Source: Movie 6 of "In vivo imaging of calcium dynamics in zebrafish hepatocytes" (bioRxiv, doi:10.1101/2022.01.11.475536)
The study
The authors make a transgenic zebrafish with a calcium sensor in its hepatocytes and film the liver of living larvae during growth, feeding, ethanol exposure and cell injury.

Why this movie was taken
It is the injury experiment. A 6-day-old Tg(fabp10a:GCaMP6s) larva, immobilised with tubocurarine in agarose, is filmed with its left side towards the lens. Hepatocytes of the left liver lobe express GCaMP6s (green, brighter when cytoplasmic calcium rises). A circle 20 µm wide near the centre of the liver was exposed to a two-photon laser for about 2 min, with no calcium readings during that time. Single panel, labelled Pre-Ablation or Post-Ablation, with a mm:ss clock. Per the methods, each time point is four confocal planes 6 µm apart, probably shown as a projection, about 8.6 s per stack, with 16 stacks before and 30 after ablation. It is unclear whether the clock restarts after ablation or includes the gap. Scale bar 50 µm.

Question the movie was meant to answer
Does hepatocyte calcium differ before and after laser ablation, and if so where and with what time course?

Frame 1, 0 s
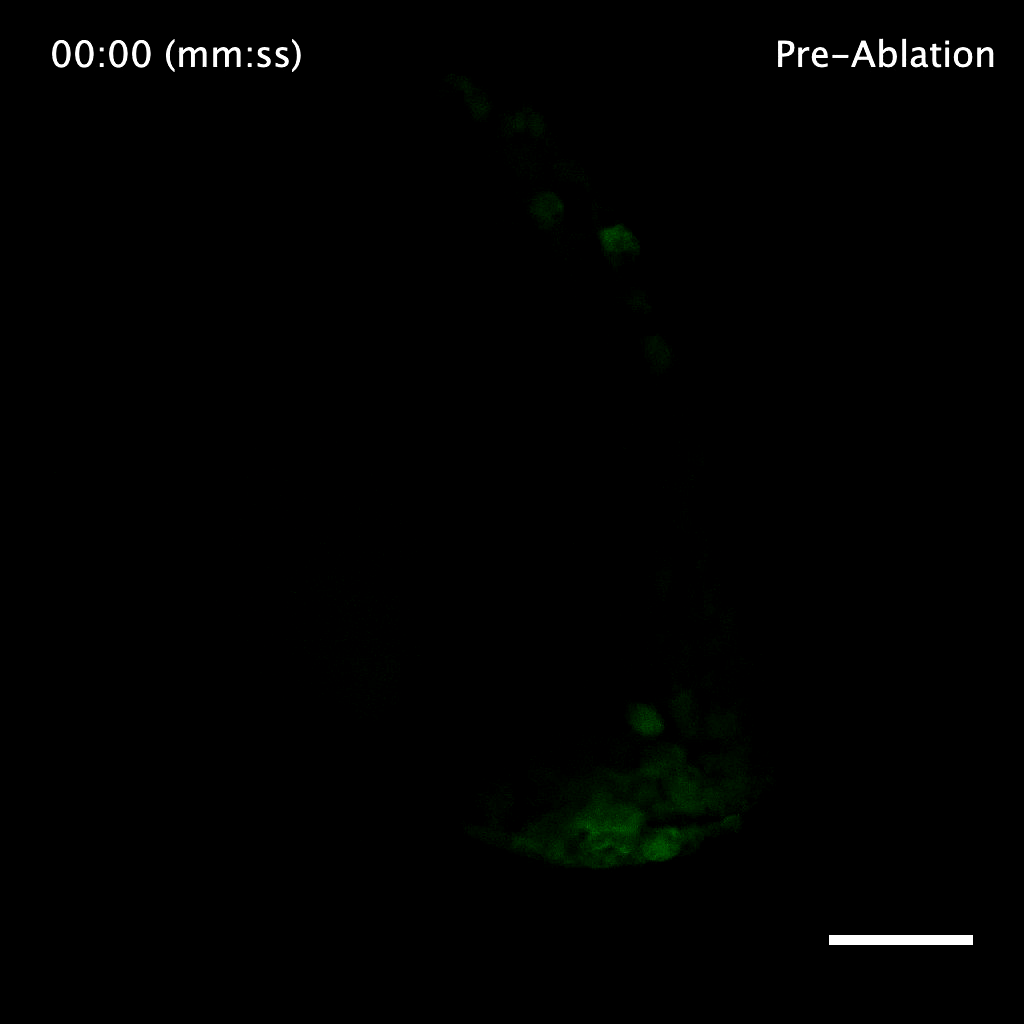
The left liver lobe of this larva is built of hepatocytes, the liver's main metabolic and bile-secreting cells, and the fabp10a promoter restricts GCaMP6s to them, so other liver cells and vessels stay dark. In hepatocytes generally, pumps keep cytoplasmic calcium low, and hormones or extracellular ATP acting through IP3 release it from the endoplasmic reticulum. The resulting pulses help tune glucose output, mitochondrial activity and bile secretion, and can pass between neighbours through gap junctions or secreted ATP (PMC6180170). The experiment asks whether destroying a patch 20 µm wide, probably one or two cells across, disturbs calcium only there or through the surrounding lobe.

Before injury, the hepatocytes that show are a bright cluster at one pole, probably the ventral tip, with one distinct oval cell just beside it, and a sparse row of single cells along one margin, each about 10–12 µm wide. These cells may have higher calcium, but uneven GCaMP6s expression or shallower depth could produce the same pattern. Faint signal is cut off in this first image, so the dark area between pole and margin shows neither where the lobe ends nor whether its cells are at rest. One time point cannot show whether any cell is pulsing; changes over the coming baseline stacks could.

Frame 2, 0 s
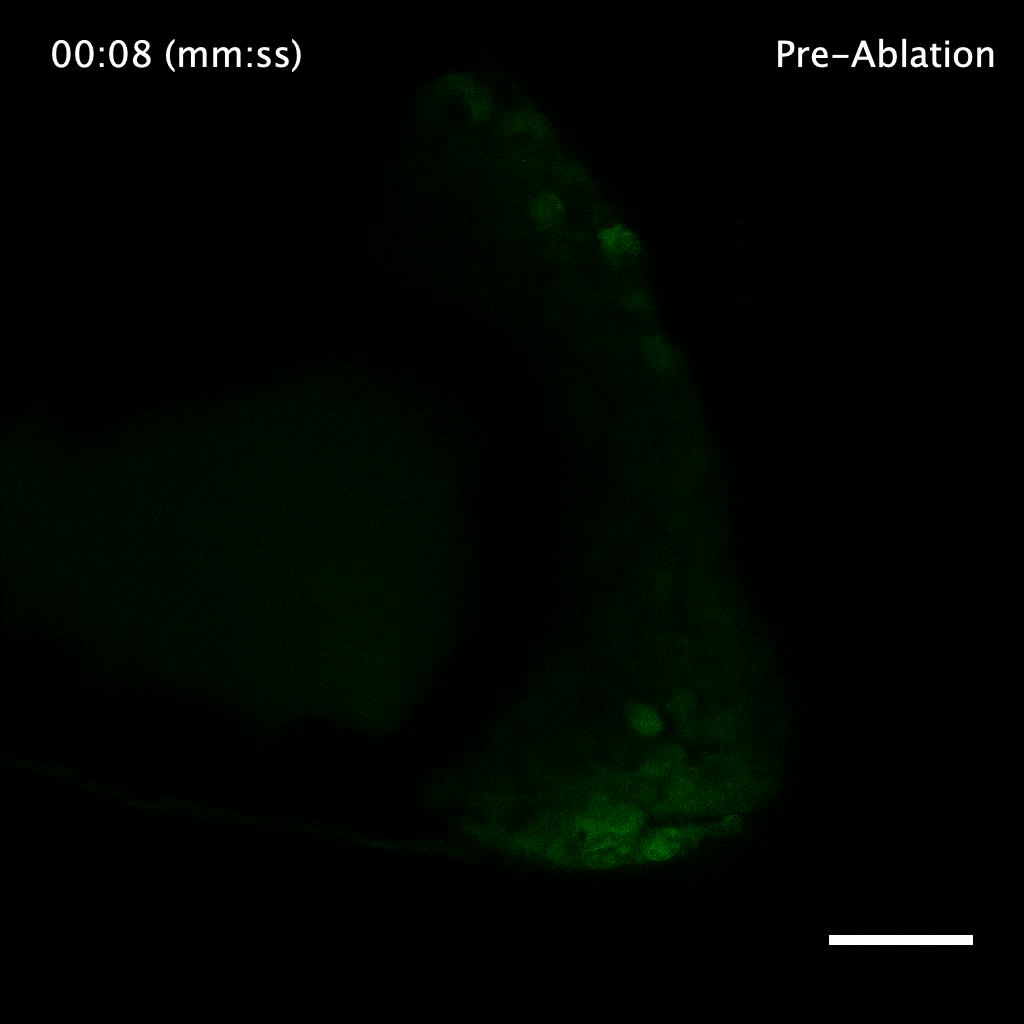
Over these 8 s the hepatocytes show no convincing calcium event. The brightest cells, including the oval one beside the polar cluster and those along the margin, keep their positions and nearly the same brightness. That is compatible with stable calcium or simply more sensor in those cells, though 8 s is too short to exclude slow oscillations.

The rest of the lobe is now faintly visible, but this is not a coordinated calcium rise: a smooth, cell-free-looking structure beside the liver, perhaps residual yolk or gut, and a thin line along the body surface appear at the same time. Since fabp10a should not drive GCaMP6s there, faint signal being recorded only from this image on explains it.

The visible hepatocytes form a curved band running from the polar cluster along the margin and around the smooth structure. Within it, resting hepatocytes give a low, fairly even signal, which shows that cells throughout the band carry at least some sensor.

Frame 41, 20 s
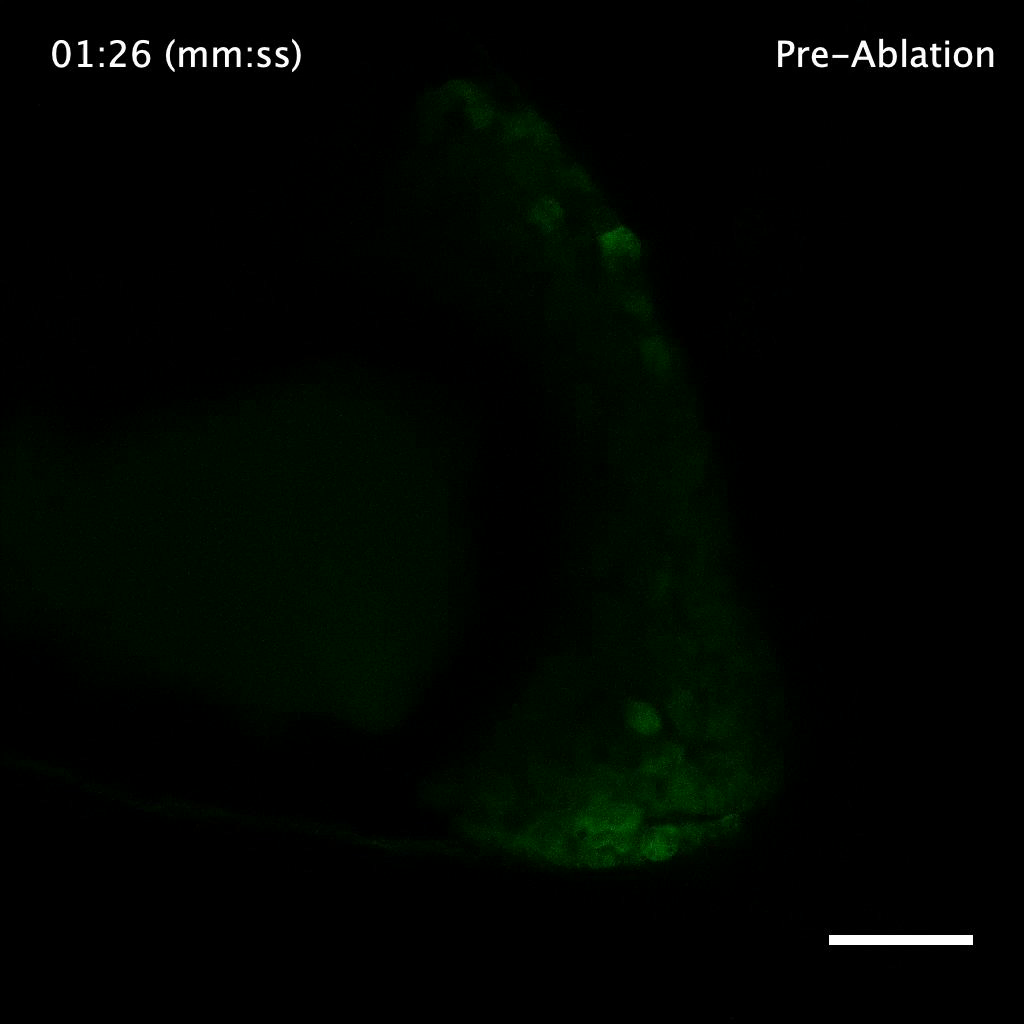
The lobe stays quiet through about 78 s of baseline on the movie's clock: no hepatocyte flashes, and no wave passes between neighbours. The oval cell beside the polar cluster, the bright marginal cell and the cluster itself remain bright throughout, while the hepatocytes between them stay uniformly dim. The marginal cell's outline and a few cells in the cluster look slightly different, but small tissue movement or a focus shift would explain that.

Hormone-stimulated mammalian hepatocytes typically pulse every tens of seconds to a few minutes, so regular fast oscillations would probably have shown here. Slow ones, or spikes briefer than the 8.6 s between stacks, could still be missed. The steadiness of the bright cells argues against pulsing and favours more sensor or a shallower position, though sustained high calcium in those cells remains possible. Pumps and calcium leaks are probably in balance across most of the lobe, giving a stable baseline for judging the injury response.

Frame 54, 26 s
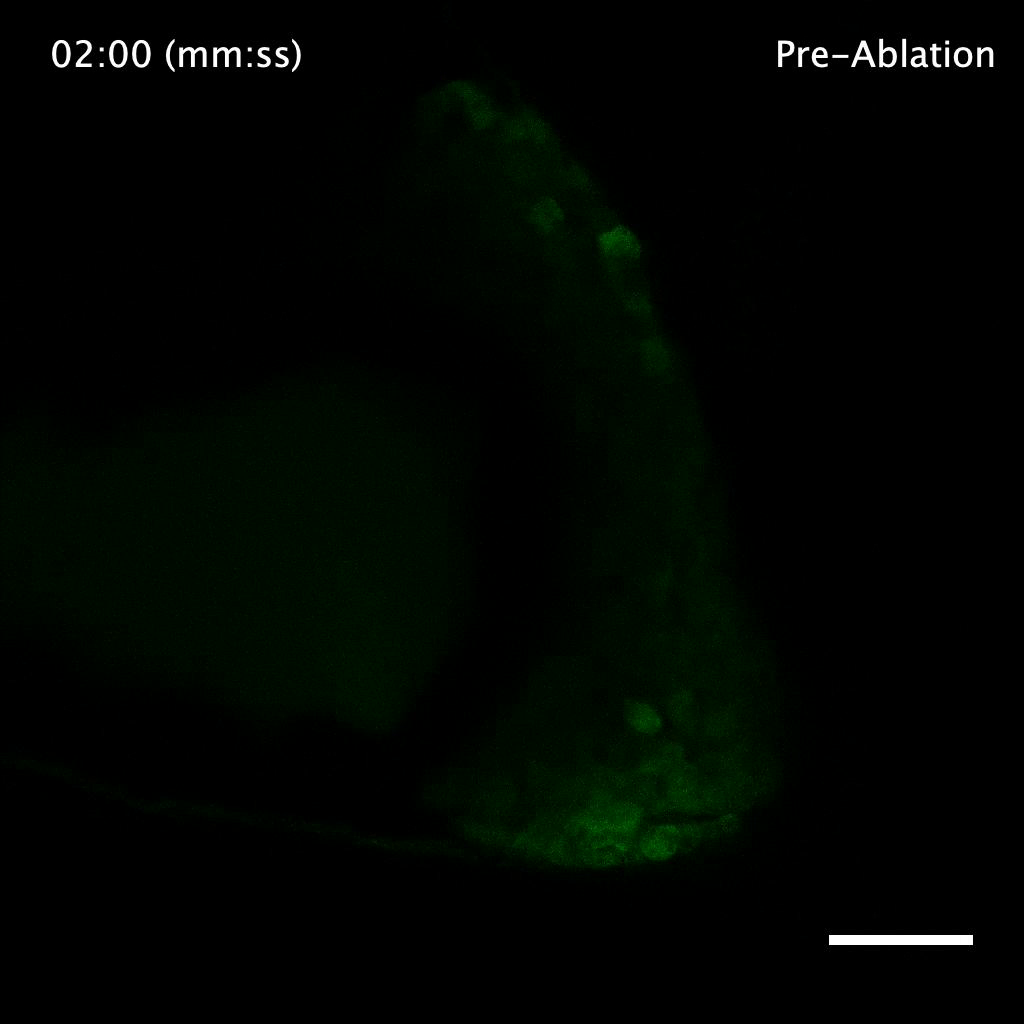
The hepatocytes remain at rest through another 34 s on the movie's clock, with no flash in any cell and no wave along the lobe. The oval cell, the marginal cell and the polar cluster keep about the same brightness, and the hepatocytes between them stay dim. The oval cell now looks more pointed and the marginal cell a little flatter, but neither brightens, so a slight shift in tissue or focus explains this better than a calcium change.

At about 8.6 s per stack, this is close to the end of the 16-stack baseline. Two minutes of steady signal further weakens the idea that the bright cells are pulsing, though it still cannot separate more sensor from sustained high calcium. It also suggests that routine imaging is not itself triggering visible calcium release, so a flash or wave after ablation would stand out against this baseline. A rare spontaneous event would remain possible.

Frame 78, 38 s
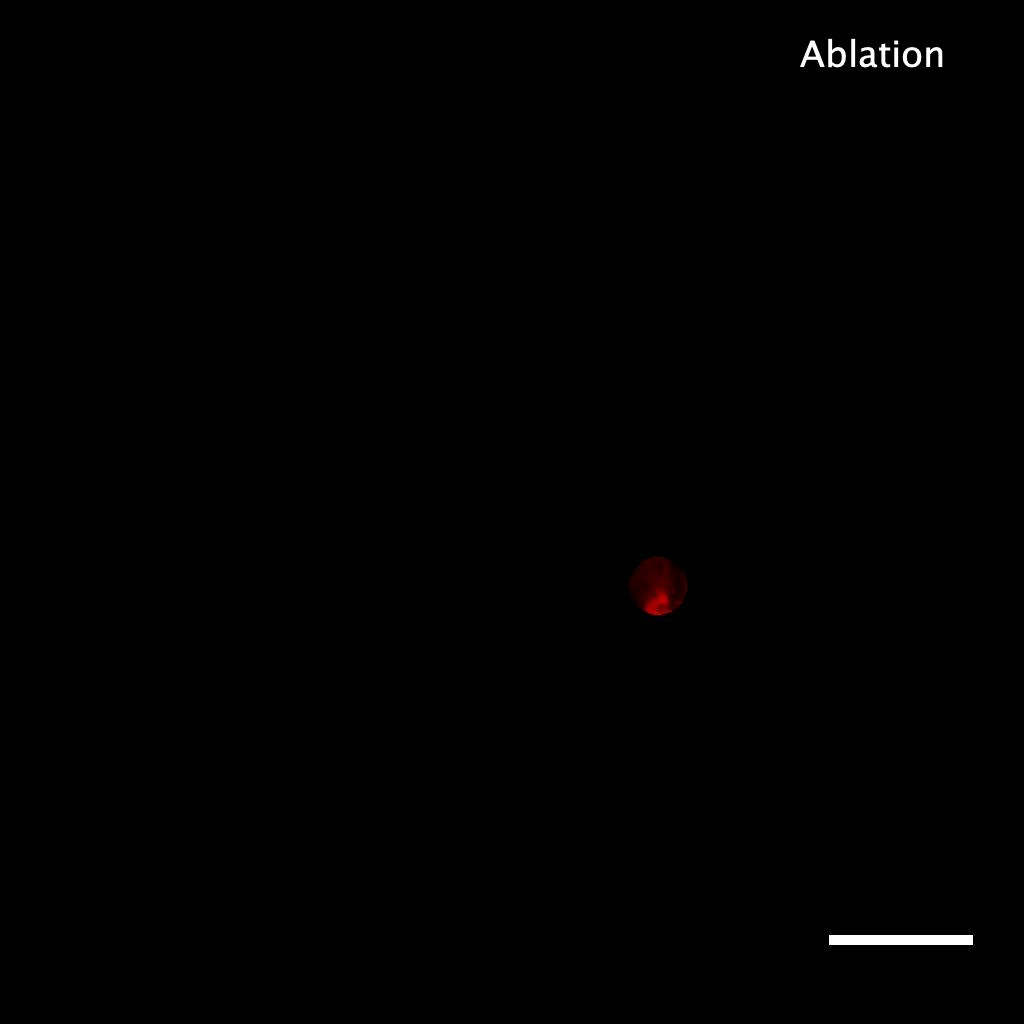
The laser is now injuring a patch of hepatocytes in the dim middle stretch of the band, about 45 µm from the oval cell and away from the polar cluster, so the target was a quiet region. Light comes only from the 20 µm circle being scanned, so the darkness elsewhere does not mean that calcium fell.

The tissue inside the circle is already changing. In the first images of the irradiation, the signal is a broad streak through the centre; it then flares about threefold at the edge nearest the polar cluster while the centre dims. A flare this local could be calcium flooding into one damaged cell that still holds sensor, or emission from heated material, and the dimming centre fits early bleaching. Autofluorescence and a small tissue shift are also possible, so the flare cannot be read as calcium or prove that cells have died.

Two-photon absorption is concentrated near the focus, where heat and reactive oxygen can rupture membranes. Injured cells would then probably take in calcium and spill ATP, which could trigger IP3-driven release in neighbours. In laser-wounded fly embryo epidermis, a calcium wave spreads through gap junctions at about 7 µm/s (PMC3629559). A wave that fast would be over before recording resumes here, leaving only later or sustained changes visible.

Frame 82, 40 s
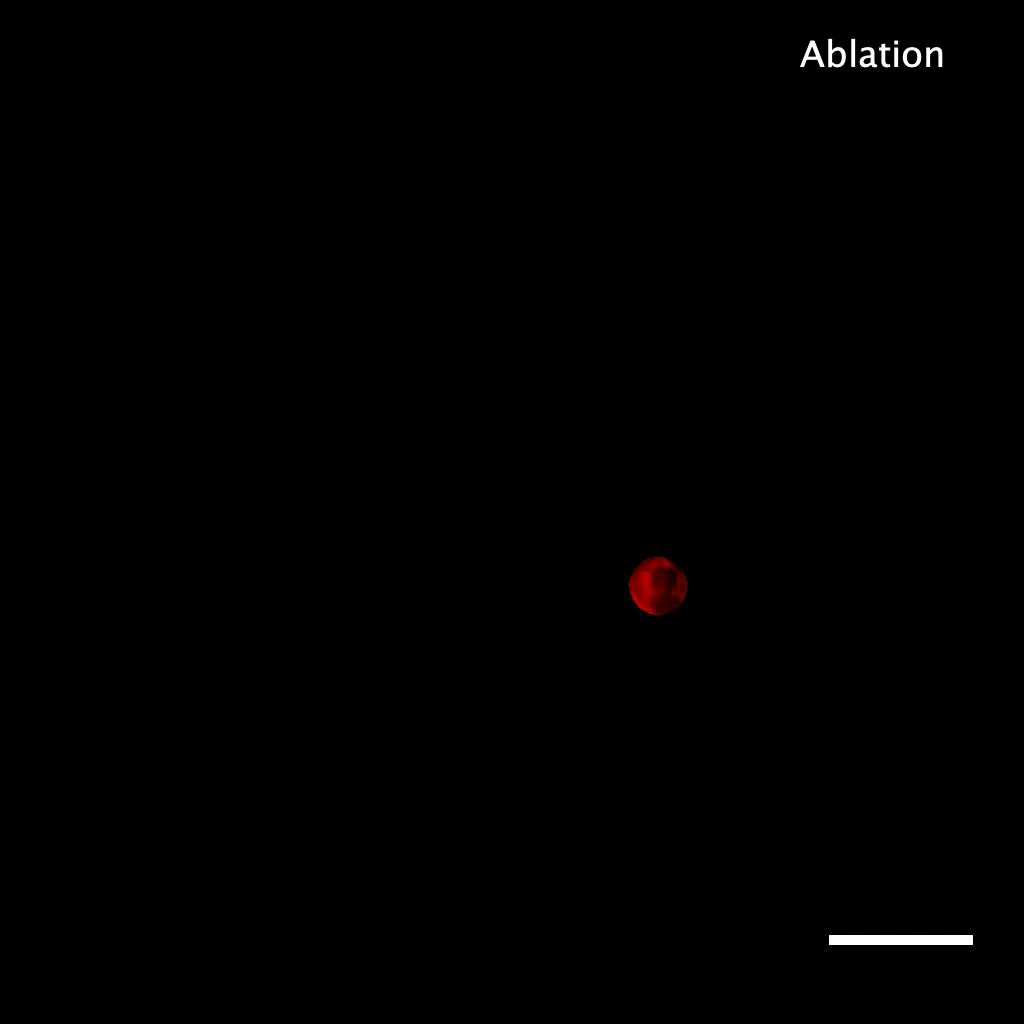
The targeted hepatocytes are still under the laser, and the light from them has redistributed. The bright patch at the edge facing the polar cluster has gone, most of the circle has become brighter, and a darker, rounded area about 8 µm across now sits off-centre inside it.

This fits tissue being altered by the beam: membranes may be failing, letting sensor and cell contents spread, while local bleaching or a fluid-filled space could leave the dark area. A nucleus is another possibility, since GCaMP6s is largely kept out of it, as is a small vessel. A shift in tissue or scanned depth could also bring different structures into view, so the change does not prove rupture. Calcium entry through damaged membranes could brighten any surviving sensor, but autofluorescence could too.

With no clock here, the real speed is unknown. The neighbours remain unrecorded, so whether damage signals have reached them must wait for imaging to resume.

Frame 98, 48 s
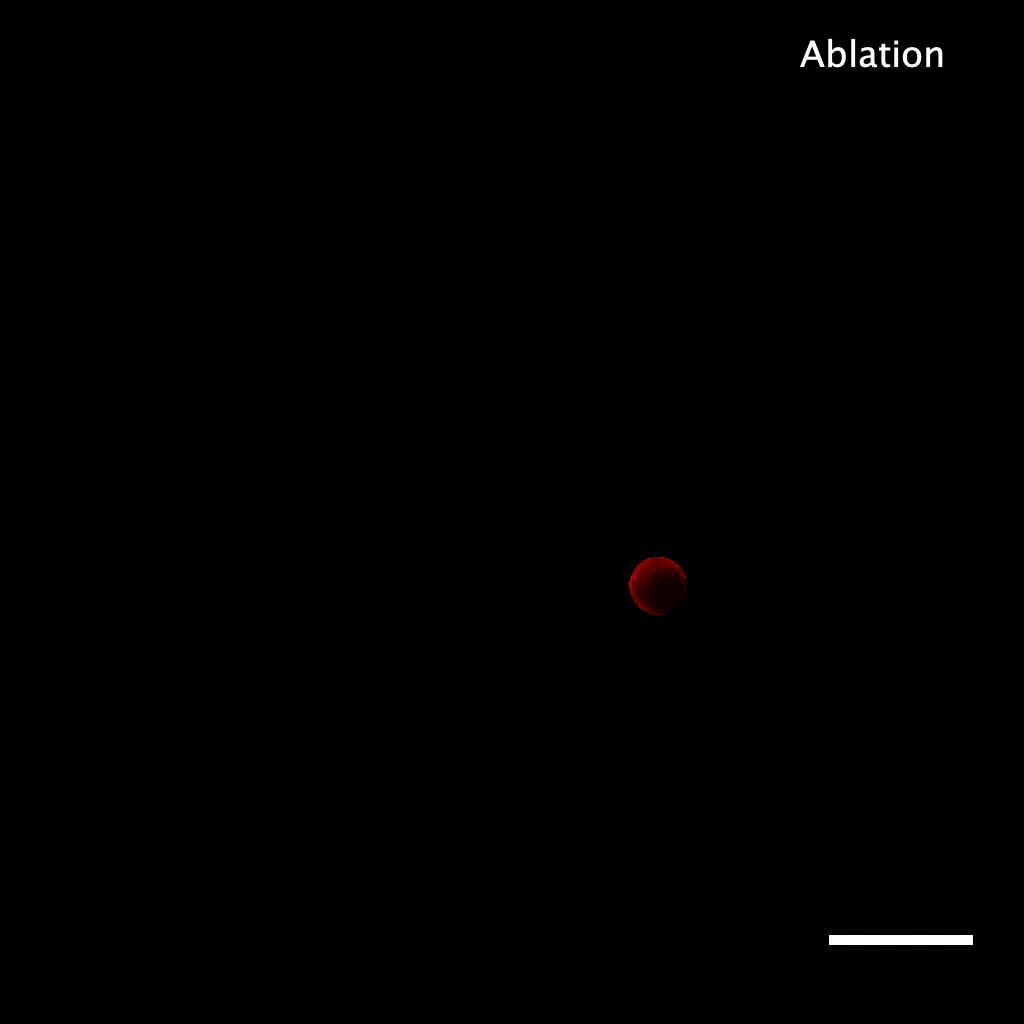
The targeted hepatocytes are probably being bleached, emptied or destroyed, because the circle flares, loses its cell-like detail and then goes dark from one side. The half facing away from the polar cluster first brightens strongly, including the place where the rounded dark area was, while a new broad dark zone forms in the half facing the cluster. That zone then spreads across the centre and towards the outer margin. Overall signal falls to about half its peak, close to where it began, but the centre drops to roughly a third of its starting level, and light survives mainly in a rim along the inner side and the far edge.

A lasting, spreading loss fits sensor and natural fluorophores being bleached, cytoplasm leaking from ruptured cells, or both. The brief flare could be calcium entering cells that still held sensor, but heated or damaged material can also glow. The rim may mark less-damaged cytoplasm, or fresh fluorophore diffusing in from outside the circle. Tissue swelling or a focus shift could contribute, so dimming alone does not prove death, nor does it report falling calcium.

The earlier rounded dark area filled with light before the later loss, so it was not a stable nucleus or vessel held in view. Neighbouring hepatocytes remain unrecorded, so any ATP-driven response is still hidden.

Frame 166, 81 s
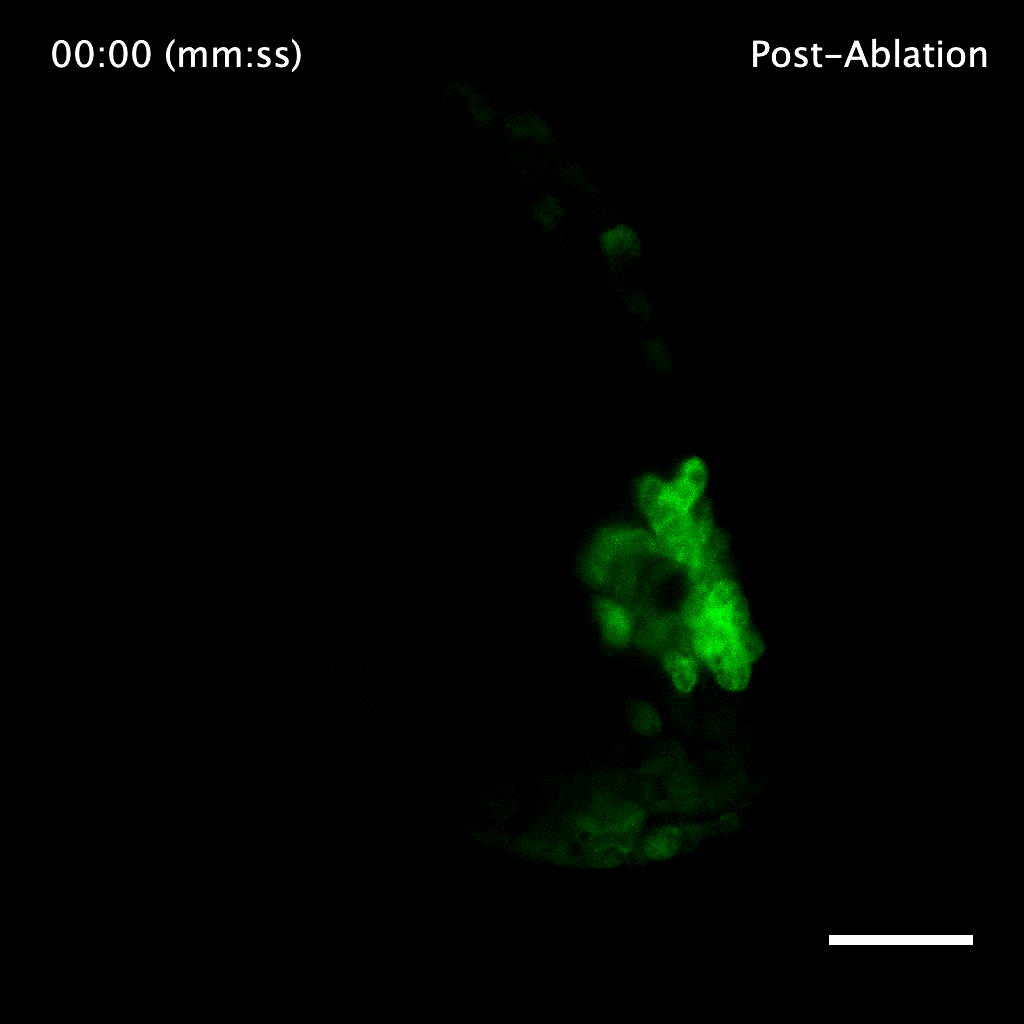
Hepatocytes around the wound now have strongly raised cytoplasmic calcium. GCaMP6s is bright in a patch about 65 by 80 µm, reaching roughly 45 µm from the target, where cells were dim before injury. Those cells therefore carried plenty of sensor, and their earlier dimness reflected low calcium. Many keep clear outlines and some a darker nucleus, so they look intact.

A dark spot about 12 µm wide remains within the target, fitting lost or bleached cells. The cells beside it are only moderately bright, while the brightest lie farther out along the band's outer margin, perhaps because those nearest lost sensor or recovered first. The oval cell, the polar cluster and the distant marginal cells are little changed, so this is a regional response.

Spilled ATP driving IP3-dependent release, or messengers crossing gap junctions, would explain calcium rising beyond the beam; stray heat or membrane leaks could contribute nearby. The clock restarts here and the onset was unrecorded, so this could be a spreading wave, a plateau or a decline.

